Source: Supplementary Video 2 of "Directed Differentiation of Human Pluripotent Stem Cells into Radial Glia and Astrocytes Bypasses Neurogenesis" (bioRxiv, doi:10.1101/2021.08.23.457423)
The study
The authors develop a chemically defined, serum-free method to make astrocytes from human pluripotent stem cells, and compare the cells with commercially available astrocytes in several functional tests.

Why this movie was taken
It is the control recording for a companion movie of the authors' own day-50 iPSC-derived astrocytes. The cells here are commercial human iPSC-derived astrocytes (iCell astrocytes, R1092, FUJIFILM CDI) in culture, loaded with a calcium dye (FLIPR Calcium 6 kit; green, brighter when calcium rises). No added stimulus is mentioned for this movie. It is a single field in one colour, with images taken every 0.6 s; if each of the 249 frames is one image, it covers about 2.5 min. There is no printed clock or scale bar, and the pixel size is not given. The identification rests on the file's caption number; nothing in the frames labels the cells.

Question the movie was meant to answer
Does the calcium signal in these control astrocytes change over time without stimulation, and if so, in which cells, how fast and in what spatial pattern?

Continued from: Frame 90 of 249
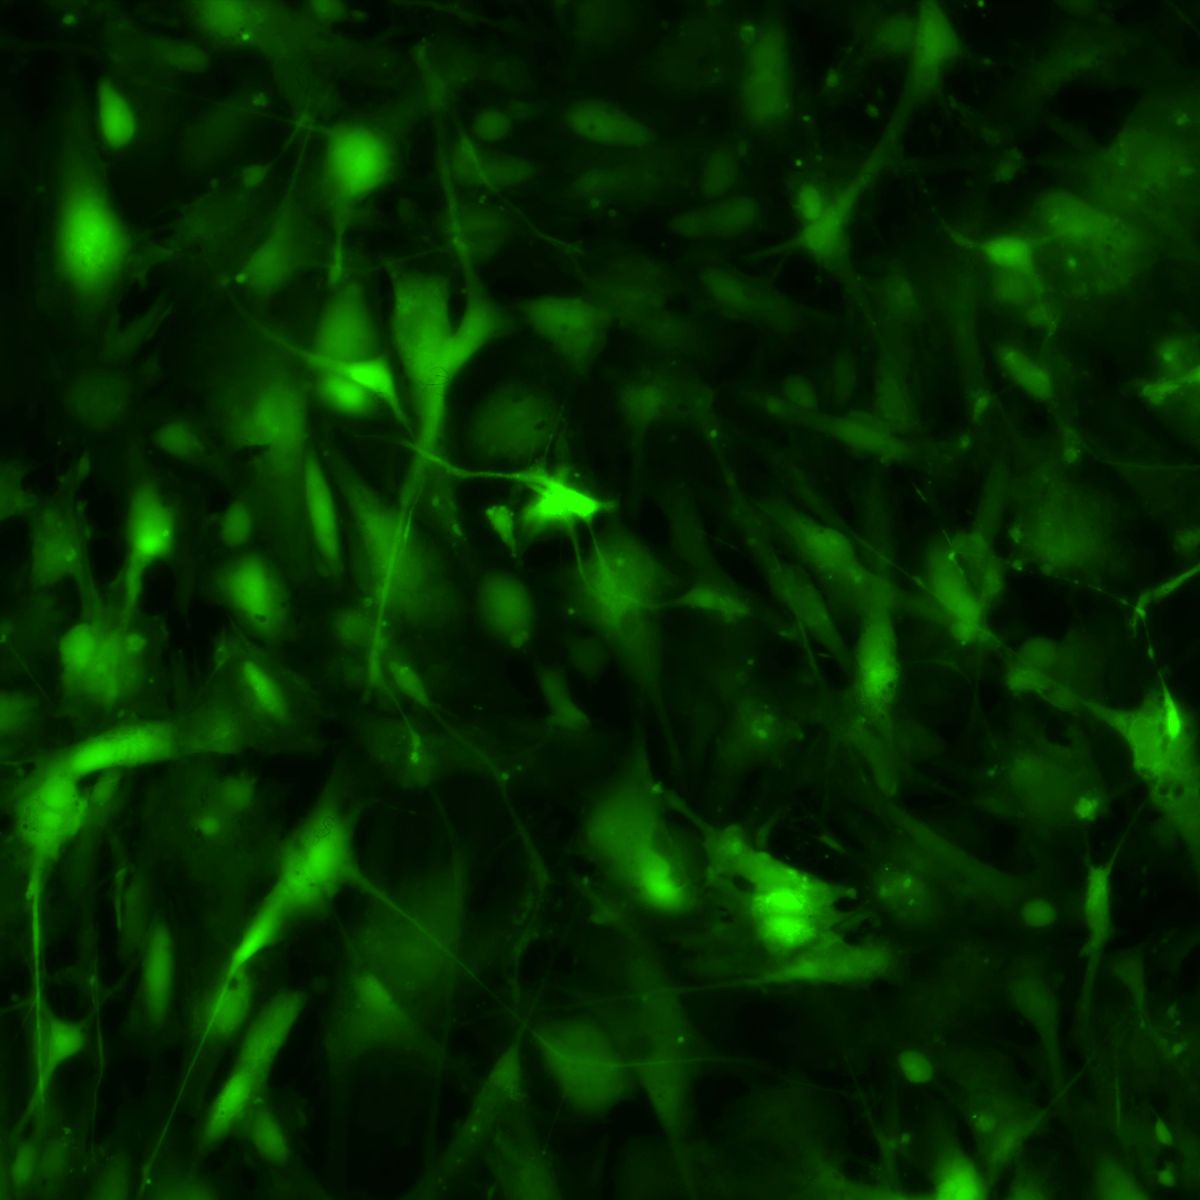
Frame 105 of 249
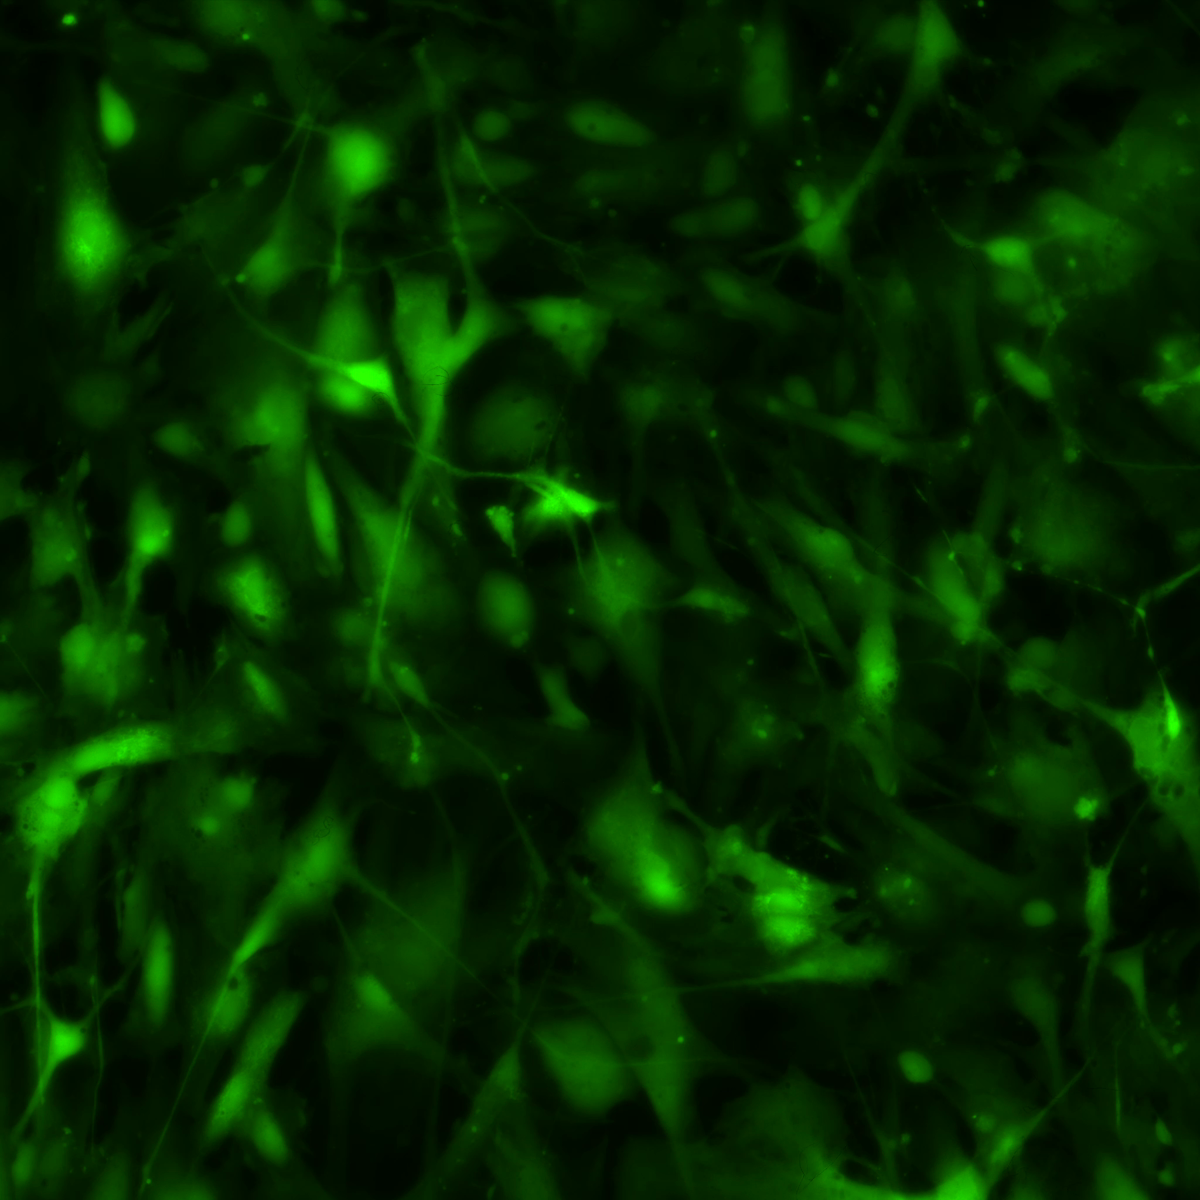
The culture keeps moving out of step: the earlier responders are clearing calcium while new cells begin to rise. Over about 9 s, the large branched cell fades further along its soma and processes, so pumping still exceeds release. The broad cell with two oval centres now dims too, suggesting that its long plateau is ending. The compact spiky cell near the middle also drops from the top of the display range, completing the change from rise to recovery, so much of its extra brightness was raised calcium rather than dye loading.

A second small triangular cell, beside the fine process below the curved cell, continues to brighten through its soma and branches. The curved cell and the body at its bend peak about 3 s into the interval and start to fall. That order would allow a local signal to pass between them, but does not show it.

Farther away, a flat, spread cell at the culture's lower edge brightens with an adjoining process, as do an elongated cell and another small triangular cell. Their separation still favours independent release over one travelling wave.

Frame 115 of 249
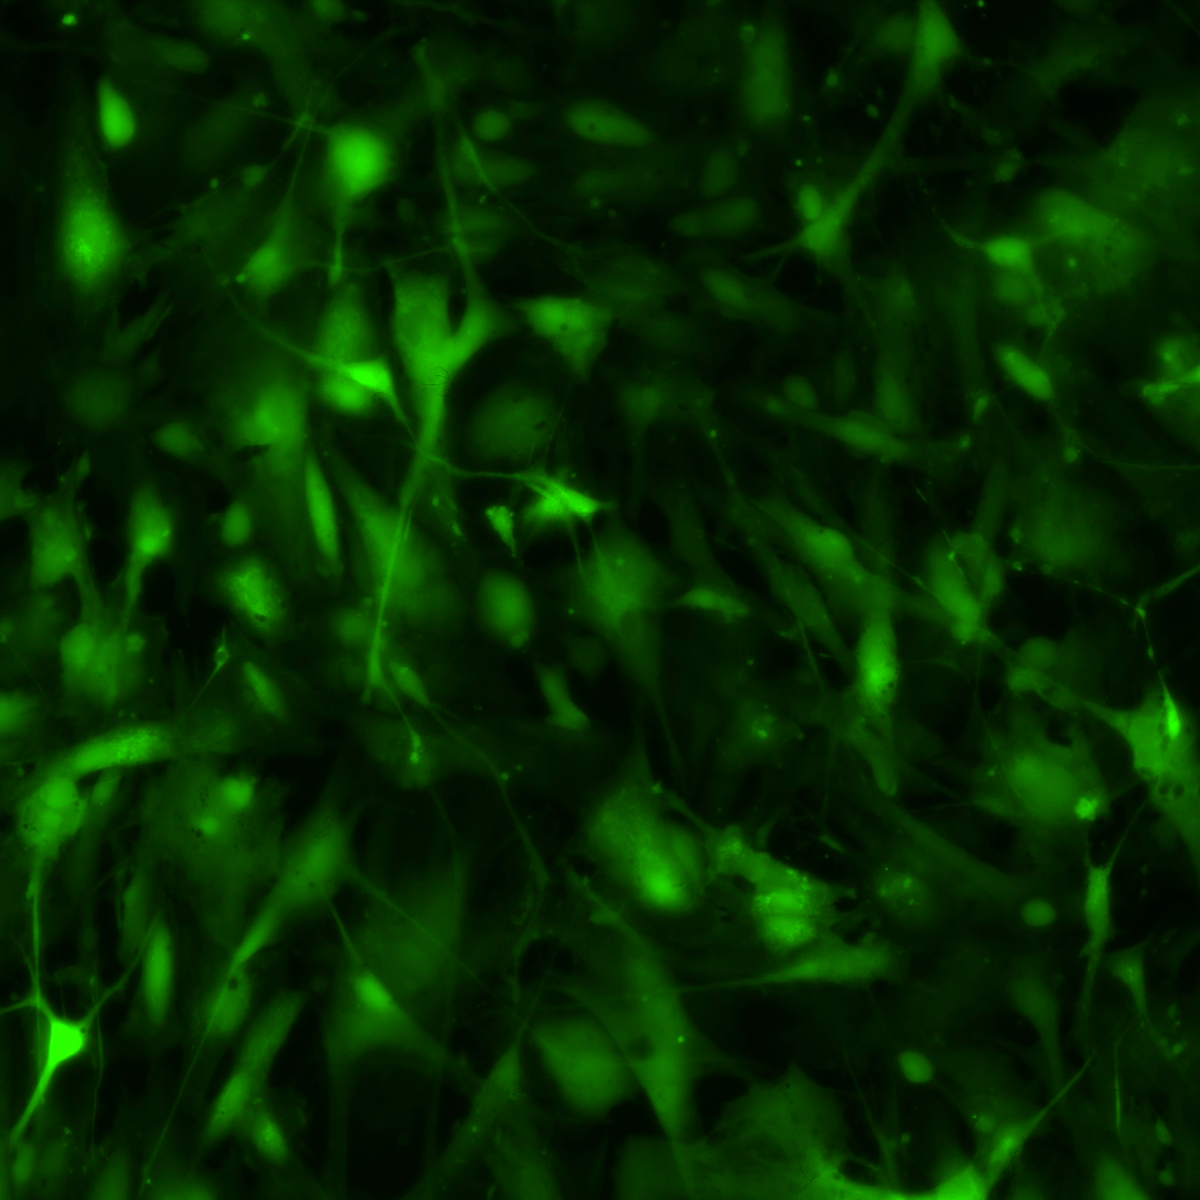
The small triangular astrocyte below the curved cell now enters the steep phase of its calcium rise while the curved cell begins to clear. Over about 6 s, the triangular soma climbs mostly in the first 3 to 4 s, then stays near the top of the display range as its thin branches stand out. This slow-then-steep course resembles the large branched cell's and fits release promoting further IP3-receptor opening.

The fine process between this pair brightens near the triangular soma but dims toward the curved cell. It therefore probably includes branches from more than one cell. Contact could allow signalling between them, but their staggered timing does not prove it.

Elsewhere, a tiny spiky structure and its thread-like process light up above the curved cell, possibly activity confined to a process. A flat cell with a bright central body and another surrounding two bright spots fill in. So does a distant spread cell that touches a still-quiet spindle-shaped astrocyte; it makes much of its rise here. Quiet cells still separate many responders, so asynchronous release remains the better explanation.

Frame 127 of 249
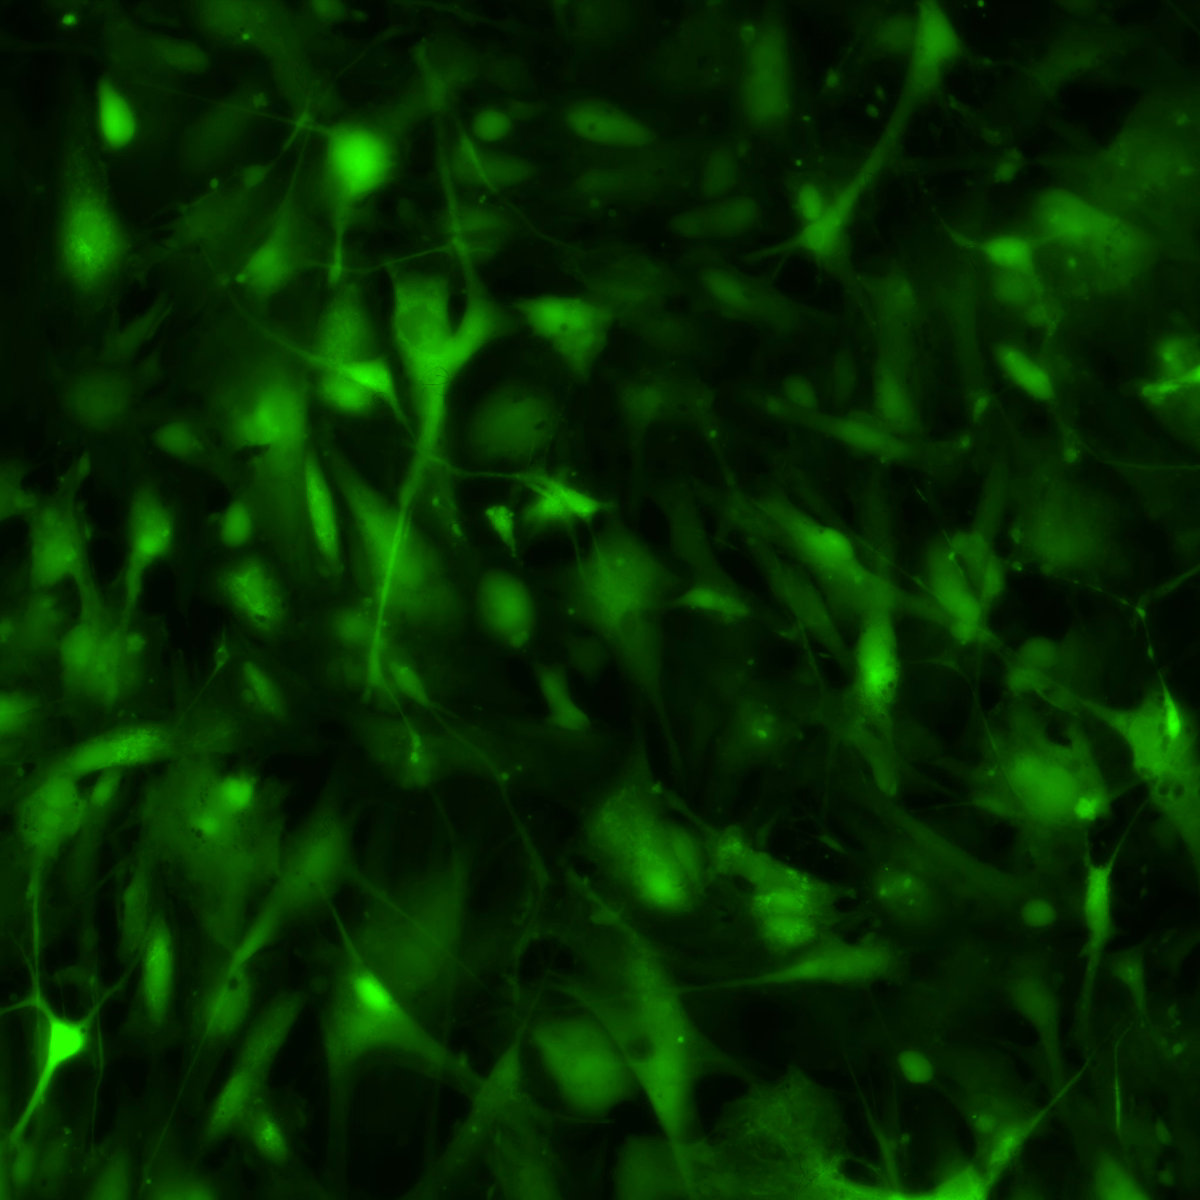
The culture stays out of step: over about 7 s, the flat astrocyte with a bright central body keeps raising its calcium while several earlier responders clear theirs. Its central oval, probably the nucleus and thick cytoplasm around it, climbs fastest in the first 3 to 4 s and then begins to level off, and its broad, thin arms become clearer. Release or entry therefore outpaces removal early and is nearly matched by it at the close.

The triangular soma remains near the top of the display range, but most of its branches start to dim. Their high surface-to-volume ratio could let membrane pumps clear them sooner, though the clipped soma may hide its own decline. The curved cell and its process dim further, and the tiny spiky structure fades within seconds, supporting a brief, local signal.

In the Y-shaped cell the nuclear outline starts to reappear although its soma is still at its brightest, so the nucleus and cytosol may be changing on different schedules, or focus has shifted slightly. The spread cell completes most of its rise to more than twice its starting signal, and the spindle cell beside it, a large round bright soma and an elongated cell begin to brighten. Rises and recoveries still coexist, with no front joining them.

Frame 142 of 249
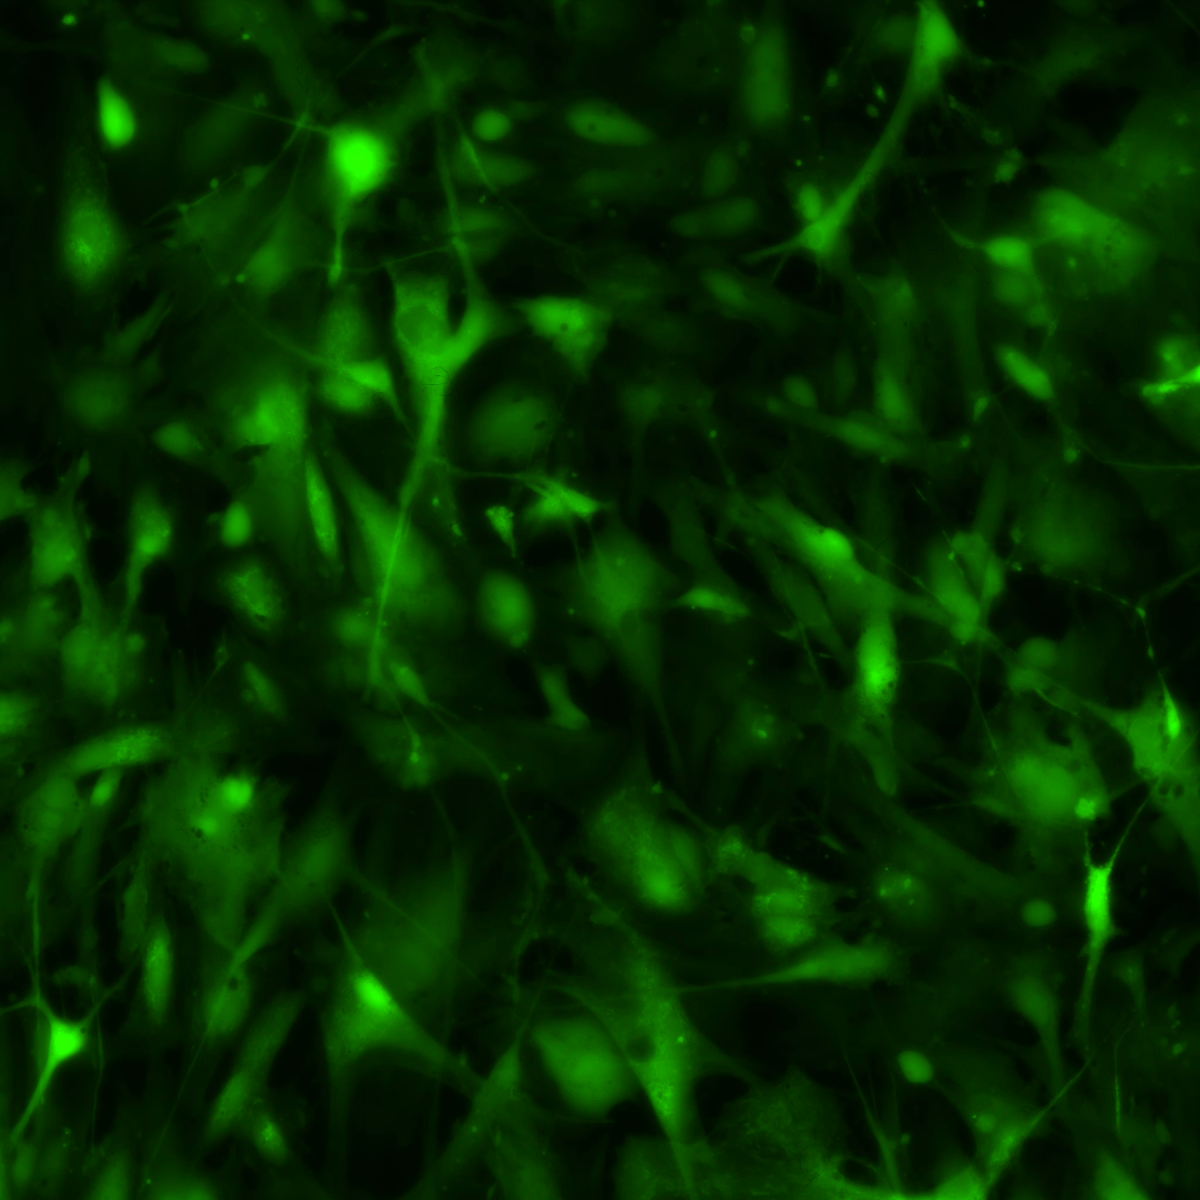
A slender, spindle-shaped astrocyte now takes its turn. Over about 9 s its soma brightens steadily, becoming distinctly brighter from the middle of the interval, and the thin forked processes at one end stand out more by the close. Release or entry therefore outpaces removal throughout this cell. The large spread cell beside its fork stays level, but on the plateau of a rise that came about 14 s earlier. A signal from the spread cell to the spindle cell is therefore possible in order, though timing alone does not show it.

The large round bright soma also makes its own strong rise, spreading toward its short tail, and the tall branched cell near the culture's upper edge and an elongated cell climb more slowly. The small triangular cell is now clearing calcium: its soma drops away from the top of the display range and its branches dim further. The soma's visible decline follows that of most branches, which fits faster clearance in thin processes, though earlier clipping could have hidden when the soma began to fall. The spread cell at the culture's lower edge also fades. Cells thus continue to rise and recover out of step, without a travelling front.

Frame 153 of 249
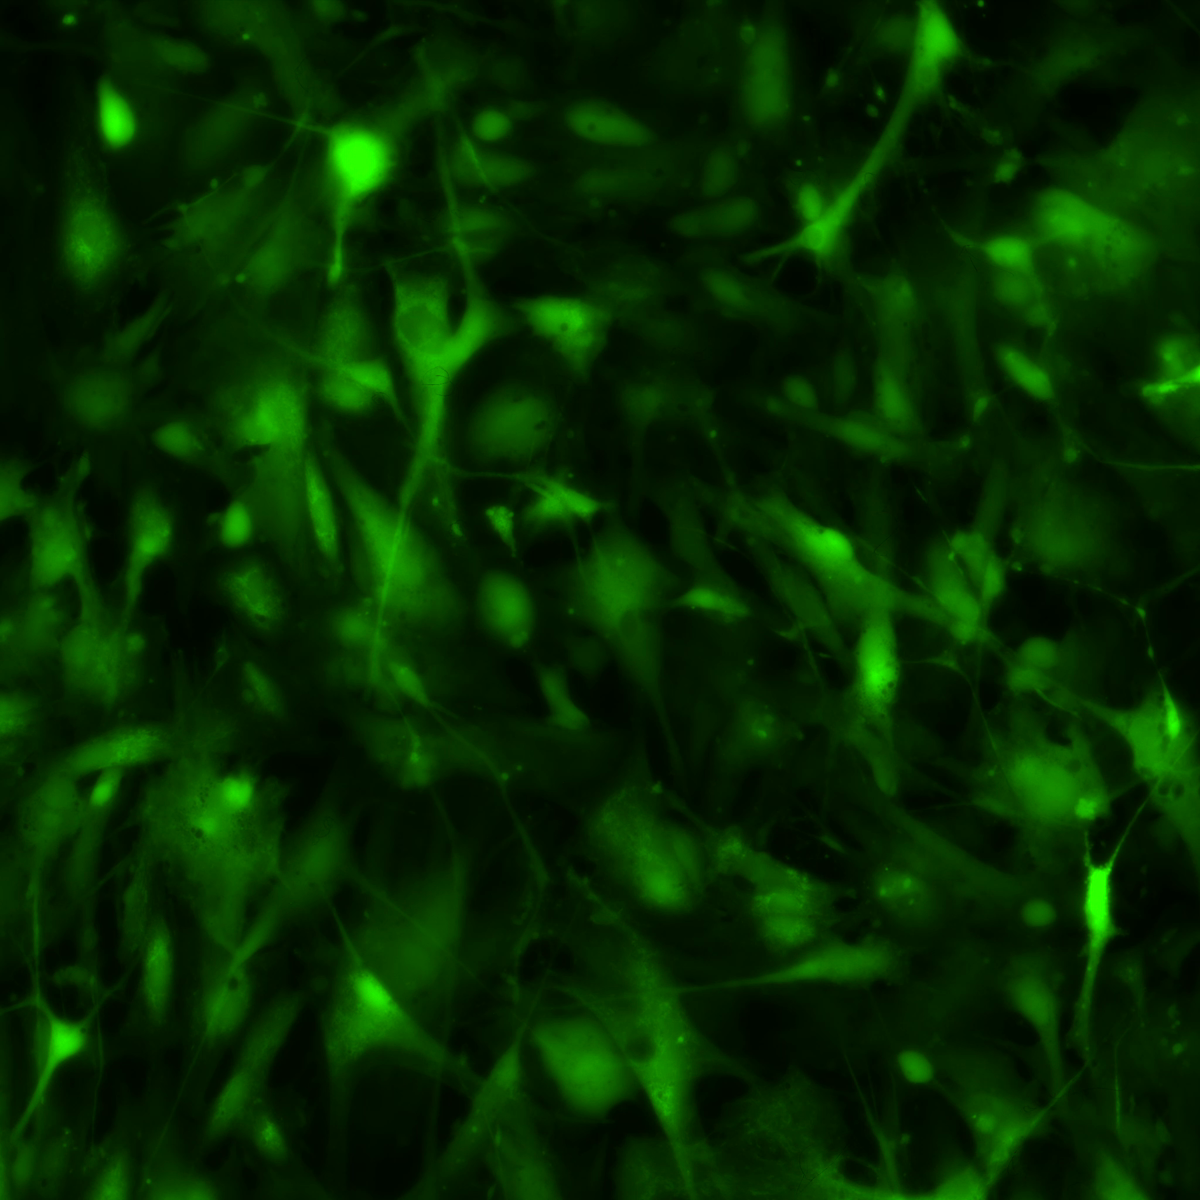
The spindle-shaped astrocyte carries its calcium rise further, and several other cells climb with it. Over about 7 s its soma brightens until nearly the whole cell body sits near the top of the display range, so any later peak or plateau is hidden. The tapering process at the opposite end from the fork, which is not clipped, also keeps brightening, so the rise involves the whole cell. Its climb has now lasted well over 10 s without an obvious jump, which suggests release or entry only modestly exceeding pump removal, rather than the sharp regenerative phase of the large branched cell.

The large round soma also nears the top of the display range, with its short tail brightening after it. The tall branched cell near the culture's upper edge continues a slow rise through its soma and long body, and a small bright teardrop-shaped cell still creeps upward. These cells are far apart and no travelling front joins them.

The spread cell beside the fork holds its plateau, so it gives no test of transfer back from the spindle cell: it was already raised. The small triangular cell continues to fade, as does the lower-edge spread cell, consistent with continued clearance.

